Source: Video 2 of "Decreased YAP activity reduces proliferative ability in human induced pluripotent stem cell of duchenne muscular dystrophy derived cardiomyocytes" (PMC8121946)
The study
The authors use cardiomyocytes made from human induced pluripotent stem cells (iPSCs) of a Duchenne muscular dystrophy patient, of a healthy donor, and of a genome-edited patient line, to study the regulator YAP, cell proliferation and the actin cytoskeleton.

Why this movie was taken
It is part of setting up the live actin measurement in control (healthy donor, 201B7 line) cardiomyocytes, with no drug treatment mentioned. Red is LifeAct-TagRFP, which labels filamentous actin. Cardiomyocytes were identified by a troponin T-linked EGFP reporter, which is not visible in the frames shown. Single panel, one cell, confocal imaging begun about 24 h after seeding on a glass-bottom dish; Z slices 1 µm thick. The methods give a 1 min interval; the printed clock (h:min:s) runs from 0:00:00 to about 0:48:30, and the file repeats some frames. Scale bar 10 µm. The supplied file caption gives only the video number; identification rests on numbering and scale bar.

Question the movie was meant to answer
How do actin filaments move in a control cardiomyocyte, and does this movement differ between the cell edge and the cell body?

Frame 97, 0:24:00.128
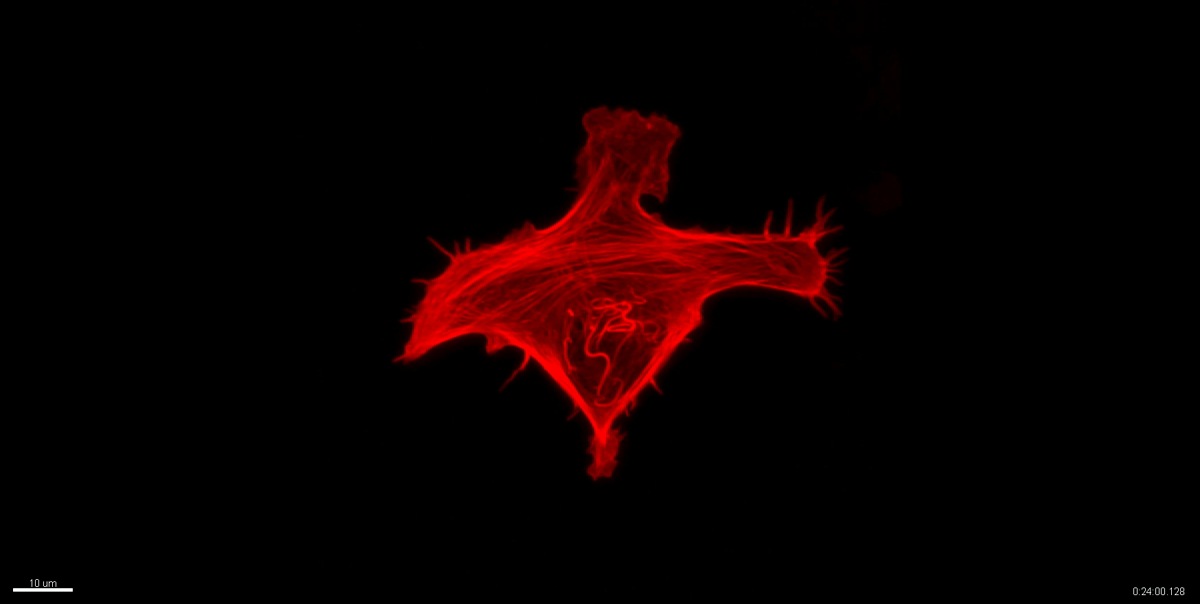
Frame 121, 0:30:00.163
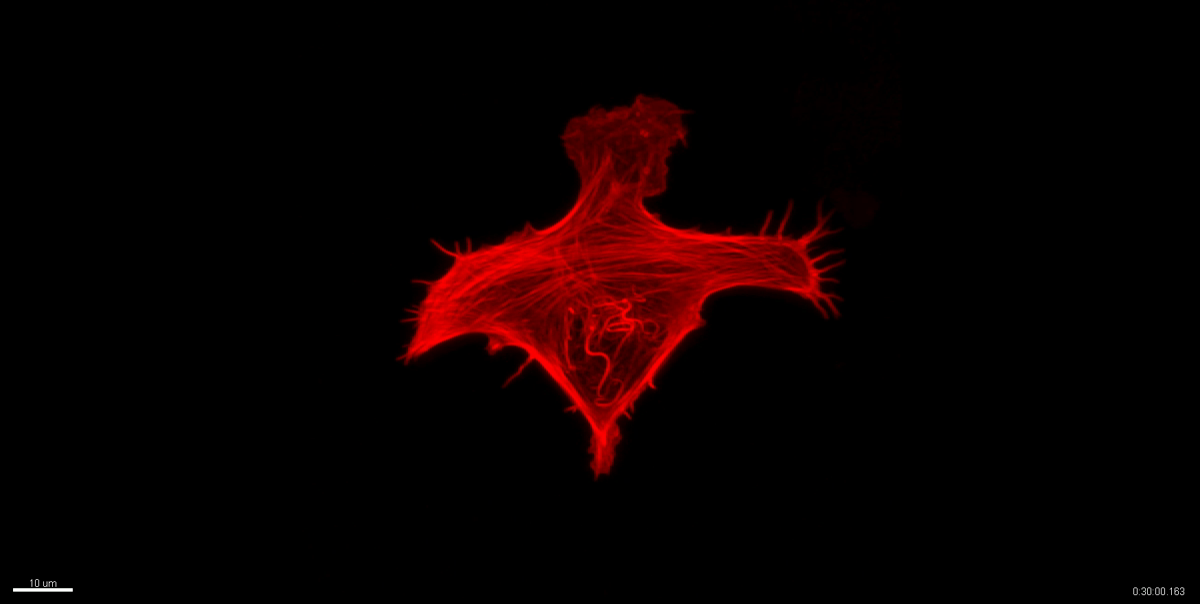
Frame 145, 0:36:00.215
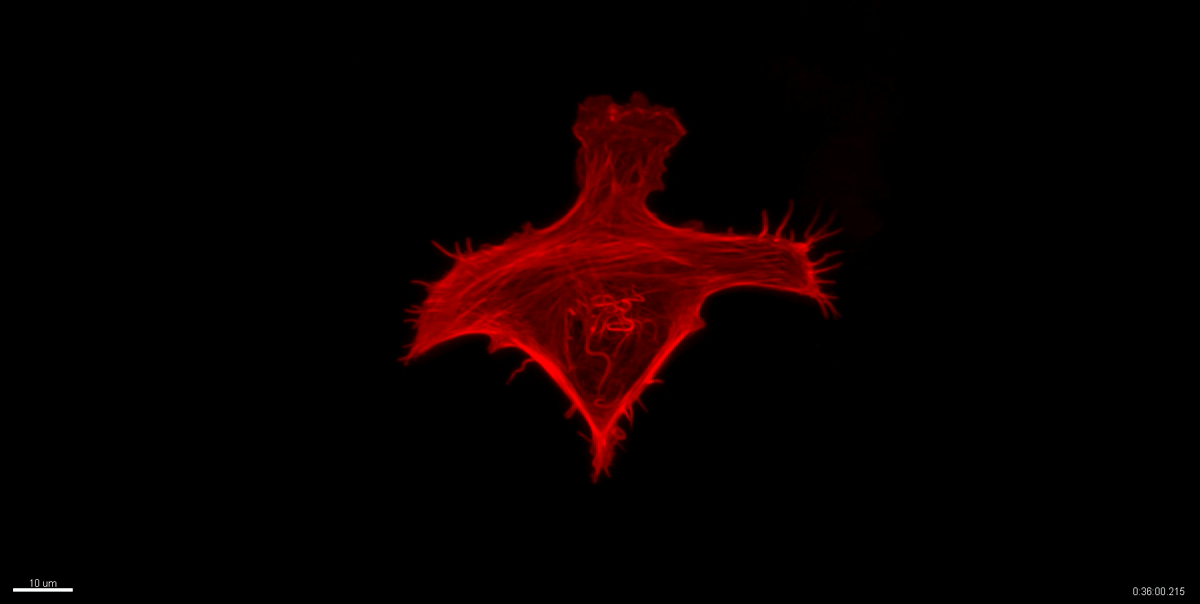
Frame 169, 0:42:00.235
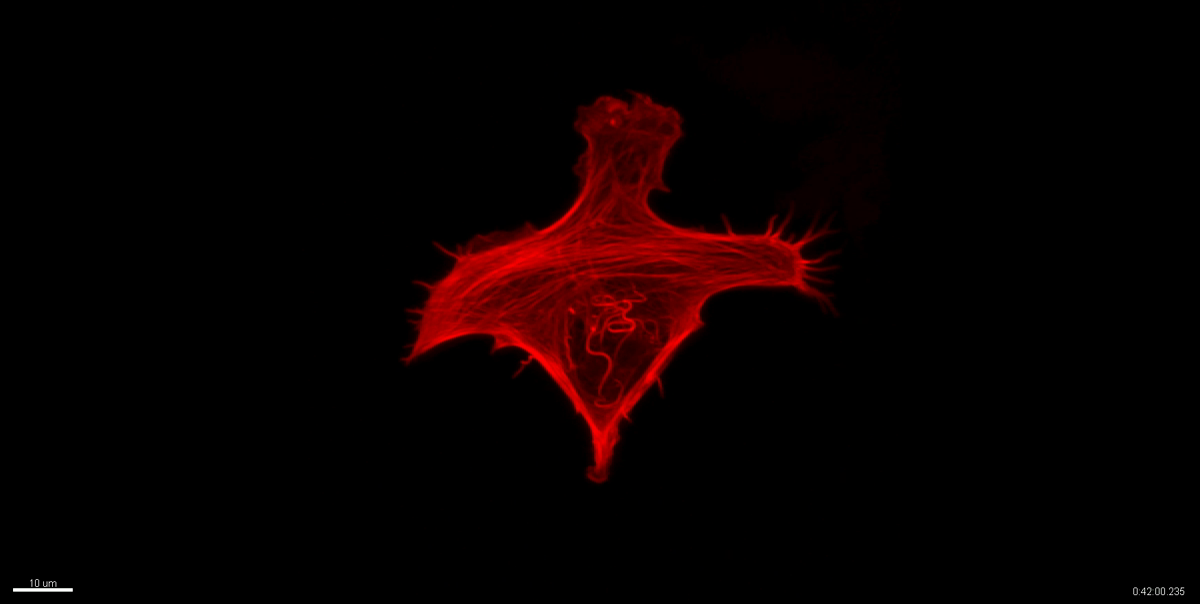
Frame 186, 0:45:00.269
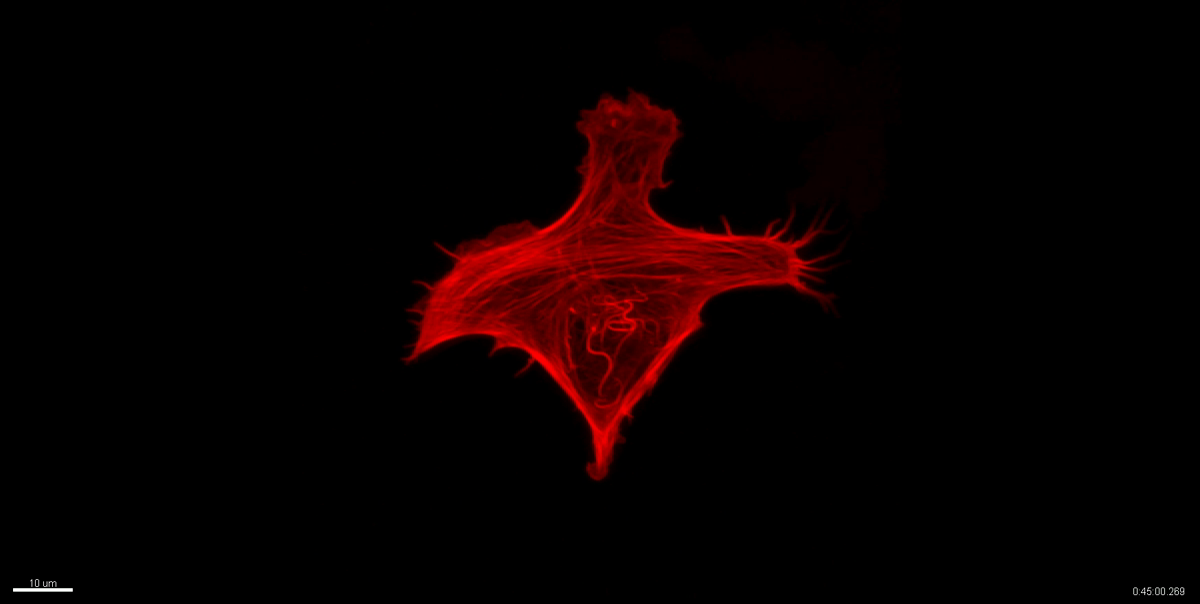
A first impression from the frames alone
A thin protrusive sheet appears to mature into a bundled, concave-sided arm. Seen: at 7:30–12:00 the upper arm ends in a weak, nearly featureless LifeAct sheet. From about 25:30, straight bundles from the body reach progressively further into it. By 36:00–45:00 near-parallel and crossing bundles run most of the arm's length toward the transverse band. The flanks draw in to concave margins, so the arm looks like a longer version of the older arms, with a small ruffling front. The earlier notes followed the sheet's outline and inward creep, not this bundle growth. Known: in other cells, lamellipodial actin condenses into arcs that join radial stress fibres growing from adhesions. Inference: the cell may be building a new load-bearing arm within about 20–30 min as it gives up its right arm. If so, edge flow is feeding body-type bundles, which bears on how edge and body actin are linked.

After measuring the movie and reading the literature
Cell arm spreads past its old actin cables
In one heart-muscle cell made from stem cells, a thin sheet spreads beyond a short arm whose main actin cables were already there and mostly stay put, while finer lengthwise strands replace crosswise ones between them.

First, the limits. This is one arm of one cell. Adhesions, myosin and load are not imaged and no raw Z-stack is available, so the mechanism is untested.

The cell begins with a short upper arm tipped with spikes. From 6 to 12 minutes a dim sheet spreads beyond them, and arm area above row 190 grows from 104 to 262 µm2 by 40.5 min. It ends as a longer arm with indrawn flanks, a ruffling front and lengthwise strands. That end state, which the first reader described, is real.

The described route is mostly not. Rescaled frames show the strongest left bundle at 6-7.5 min, ending near the old cell edge, with the right strut visible by 9-12 min. Between 12 and 45 min template tracking puts the left tip about 1 µm inward, while the edge above advances 3-5 µm. A second measure agrees up to 42 min but jumps outward in the last two time points, to about 5 px beyond its start. This may be late growth or a neighbouring fibre. The right strut is tracked only weakly. So steady outward growth from 25:30 is contradicted for one bundle of the two, and untested to the same standard in the other.

Between the bundles, crosswise texture falls and lengthwise texture rises from 0.10 to 0.25 of the area; a body control does not change. The switch survives most thresholds and windows. Artificial dimming does nothing, and removing haze raises both orientations, so neither alone explains it. Yet absolute lengthwise signal, corrected for bleaching, ends only 17% above its 12 min value, and the longitudinal share of the mid zone falls again after 36 min. The left flank bundle also strengthens late.

The best reading, about 70%, is ordinary conversion of a lamellipodium into lamella around older bundles. The nearest opened paper describes stress-fiber ends that stay fixed while actin flows past, in fibroblasts and melanoma cells; another describes overrun filopodia that persist as radial bundles. In iPSC cardiomyocytes, edge fibers are known to flow inward.

Whether edge flow feeds body bundles stays open: mid-arm texture creeps inward at about 0.06 µm/min, the base hardly moves, and no fibre was followed between them. The right arm was shrinking before the sheet appeared.

The paper reports retrograde flow with stress-fiber organization and boxes this arm as 'cell edge', without describing its remodelling in what I read. None of five other movies gave a clear repeat by eye. An ordinary single case; it scores low.

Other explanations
(a) Progressive distal growth of the main bundles from about 25:30 (first reader): about 10%. The left tip is steady or slightly inward to 42 min; the last two time points leave room for late growth.
(b) Dimming or haze loss unmasking existing strands: about 5% as the whole cause of the orientation switch, about 30% as a contributor. Tested: scaling frames by 0.7 leaves densities unchanged, and removing 30% local haze from the 12 min frame raises both longitudinal (0.11 to 0.16) and transverse (0.21 to 0.28) density, not the observed switch to 0.25 and 0.11. The small absolute gain favours some contribution.
(c) Edge flow feeding body-type bundles: about 20%. Mid-arm creep fits; base motion is almost nil and no feature was followed from arc into bundle.
(d) Change of focus or projection: cannot be excluded without raw stacks; the body control is flat.
(e) New load-bearing arm replacing the right arm: cannot tell. The right arm was shrinking before the sheet appeared and load is not measured.
Not exclusive; percentages do not sum to 100.

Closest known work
Nearest: PMC2535565 (passages opened): spreading fibroblasts and melanoma cells; the edge extends by lamellipodium protrusion, adhesion formation and lamellum advance, with flow along radial stress fibers whose peripheral ends 'did not change with time'. Same: near-fixed ends, moving texture. Differs: cell type, adhesions imaged. Left as new: only that a similar pattern is seen in one iPSC cardiomyocyte arm, plus the orientation switch between bundles.
PMC4167701 (passages opened): filopodia shaft adhesions overrun by a lamellipodium mature and retain radial actin bundles. Same: sheet overruns a spiky edge. Differs: fibroblasts, integrin label.
PMC4714978 (passages opened): dorsal fibers elongate at adhesions; arcs fuse into ventral stress fibers. The first reader's model; steady outward elongation is not seen here.
PMC6307863 (passages opened): human iPSC cardiomyocytes; edge muscle stress fibers flow inward and become sarcomeres over hours. Same cell type and LifeAct probe; not an arm.
PMC7877910 (search abstract only, not opened): stress fibers arising from the cortex.

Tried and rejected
Arm-axis kymographs: inward-moving bands in the middle and right axes, no outward-moving bundle end by eye. Row-by-row longitudinal front: noisy before 27 min, used only as support. Right-strut template: weak late. A left-tip template from 15 min failed in the last two time points. Distal-zone ridge index is affected by ruffles and bright spots. A horizontal brightness step near row 182 was noticed but not explained. My earlier remark that the flow was probably an underestimate is withdrawn: the method recovers imposed rigid shifts, though non-rigid motion was not calibrated. The haze rival as the whole cause was tested and lowered.

